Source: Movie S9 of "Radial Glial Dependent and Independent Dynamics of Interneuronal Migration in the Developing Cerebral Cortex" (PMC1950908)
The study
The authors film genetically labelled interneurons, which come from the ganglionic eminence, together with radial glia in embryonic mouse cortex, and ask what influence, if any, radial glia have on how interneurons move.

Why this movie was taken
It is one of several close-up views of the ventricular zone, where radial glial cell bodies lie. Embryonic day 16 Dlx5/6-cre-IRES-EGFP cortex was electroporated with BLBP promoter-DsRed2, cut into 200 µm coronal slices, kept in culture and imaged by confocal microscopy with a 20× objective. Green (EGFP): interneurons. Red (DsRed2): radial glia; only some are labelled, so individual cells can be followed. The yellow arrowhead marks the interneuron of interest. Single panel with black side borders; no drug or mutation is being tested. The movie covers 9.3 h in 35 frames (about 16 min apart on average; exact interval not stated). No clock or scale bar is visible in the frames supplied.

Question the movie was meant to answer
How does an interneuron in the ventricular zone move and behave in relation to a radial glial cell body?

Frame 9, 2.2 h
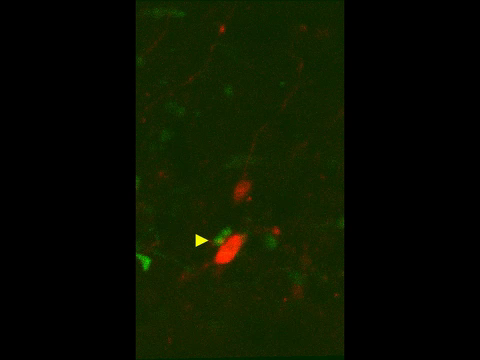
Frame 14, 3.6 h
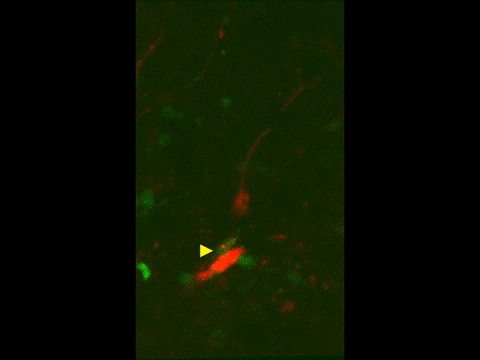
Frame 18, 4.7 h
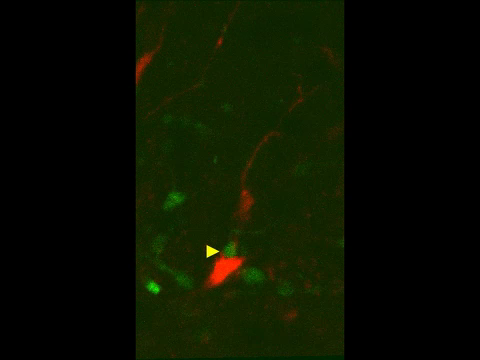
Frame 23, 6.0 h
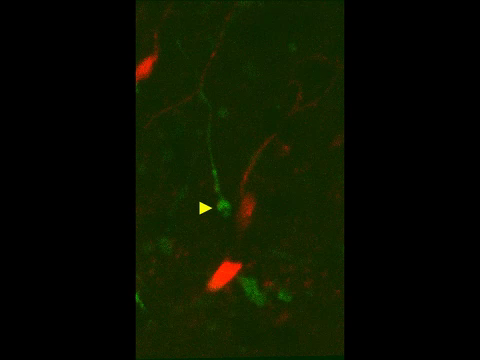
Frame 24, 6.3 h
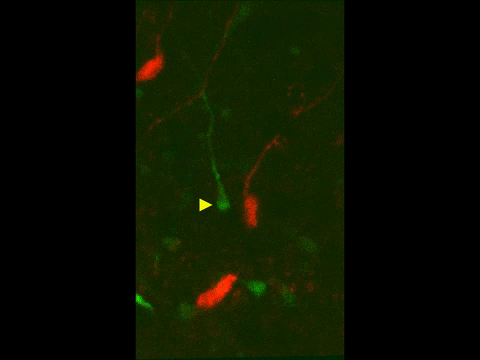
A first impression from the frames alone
Glial soma sends out irregular protrusions beside the interneuron just before it repolarizes. Seen: DsRed protrusions appear on the shoulder facing the interneuron at 3.8 h, are largest at 4.1-4.4 h and are mostly gone by 4.7 h. The interneuron shows a thin pial process at 4.4 h and a lengthening one from 4.9 h. The neighbouring labelled glial soma shows no similar burst. Inference: the glial soma may actively probe or signal to the interneuron, with withdrawal of its protrusions linked to the new exit polarity. The soma would then be a responsive partner rather than a passive scaffold. Passive squeezing or independent glial remodelling before nuclear descent could look the same.

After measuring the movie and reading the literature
Radial glial cell body briefly changes shape beside interneuron
In one glial cell in one movie, the cell body briefly shows lumpy projections beside a paused interneuron, but they overlap with the start of the interneuron's new outward process, the arrowhead graphic partly hides them, and nothing shows that the glial cell is signalling.

An interneuron travelling tangentially settles on a radial glial cell body in the ventricular zone, stays for hours, then grows a process toward the pia and leaves. The first reader noticed irregular projections on the glial cell body just before that exit and suggested that the glia was probing or signalling.

No test of cause can be run here: the movie holds one event in one cell, without z data. The one test of repetition came out against, with no matching event in 4 of 4 other ventricular-zone movies opened, by eye; S12 is too crowded to judge well.

The projections are seen. Red lobes stand off the upper-left shoulder in frames 15-17 and are largely gone by 18. Bright off-axis pixels reach 23 and 39 in frames 16-17, then 0-8 in frames 18-23. Two other bright glial somata rarely show this (at most 6 pixels in 13 of 14 frames, and 0 in 8 of 8), so the event is unusual for the cells measured. That favours the first reader.

Other parts fail. A smaller red bump sits under the interneuron from frame 9, and frame 12 equals frame 16. The arrowhead hides much of the region in frames 15-19. The largest lobes lie beside the interneuron, which sits above. Above all, the order is overlap: a pial tip is visible in frame 14 and a pial process in frame 17, the frame of largest lobes. Figure 2C of the paper shows both together at 4.1 h.

The cause stays open. Local remodelling of the soma edge is my leading reading, at about even odds. It is not neatly tied to nuclear descent, since the soma does not shift relative to its neighbour until frame 24, nor to rounding, since frame 21 is round without lobes. Passive deformation is possible. So is overlap in depth: the interneuron dims by nearly half around frame 15, and a faint process of the upper glial cell reaches it where the new process begins. That fibre might guide the exit, but only proximity is seen.

The paper displays the lobes but does not describe them; it reports probing endfeet, not probing somata. Related protrusions are known in chick apical endfeet and in cultured radial glial processes. I found no report of soma protrusions timed to interneuron turning, but one relevant mouse paper could not be opened.

Verdict: a real, brief shape change in one cell, with overlapping timing and no demonstrated role.

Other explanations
1. Active probing or signalling by the soma, withdrawal linked to exit (about 12%). For: unusual among measured somata, beside the marked interneuron, during contact. Against: order is overlap; lobes are beside, not under, the new process; small ones from frame 9; 0 of 4 other movies; no causal test.
2. Passive squeezing or pulling of the soma edge by the interneuron (about 20%). For: contact from about frame 5 and a red shoulder at the contact from frame 9. Against: largest lobes lie left of the interneuron; frames 5-8 and 18-22 have contact but few bright pixels.
3. Focus or overlap artefact (about 18%). For: a faint red process from the upper glial cell runs to the interneuron's position in frames 14-22, and the interneuron dims. Against: lobes look continuous with soma 1, and the neighbour soma shows no consistent dimming (peaks 123, 167, 129, 126 in frames 14-17).
Side rival on exit polarity: the new process starts where the upper cell's descending process reaches the interneuron. Proximity in projection is seen; guidance is untested.

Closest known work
Nearest opened: PMC1950908 (source). Same: this very cell in Figure 2C, and probing radial glial endfeet contacting interneurons. Different: soma lobes are shown but not described; what is left as new is only a description of one soma's lobes and their overlap with the new pial process.
PMC8995095 (opened by passages): actin-dependent lateral protrusions of neuroepithelial apical endfeet in chick spinal cord, withdrawn during delamination; differs in cell part, species, and no migrating interneuron.
PMC6589654 (opened by passages): protrusions on processes of cultured radial glia, ANO1-dependent; differs: processes, not soma, no interneuron.
PMC8806189 (abstract only): motile lateral processes of Müller glia in retina.
PMC3716275 (Nelson 2013; title seen in a check, could not be opened): dynamic interactions between intermediate progenitors and radial glia in mouse neocortex; details unchecked, so it could hold closer precedent.
Seven searches found no report of radial glial soma protrusions timed to interneuron repolarization.

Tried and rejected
Duplicate frames as the cause: rejected (7/8 and 24/25 only). Background or gain jump: rejected. Arrowhead as sole cause: rejected, red lobes lie outside its mask. My own idea of remodelling before ventricular descent: not supported, since the soma does not move relative to the upper neighbour until frame 24. My use of frames 28-31 as measured 'later irregularity': withdrawn, segmentation fails there; only the appearance by eye remains. Neighbour soma as a clean negative in frames 15-19: rejected as too dim; its later bright frames do count against my reading. The upper-left soma is near the panel edge at first. Automated process-length tracing in a check was unreliable, so process timing rests on the images in checks. The first S10 crop missed the soma and was redone.

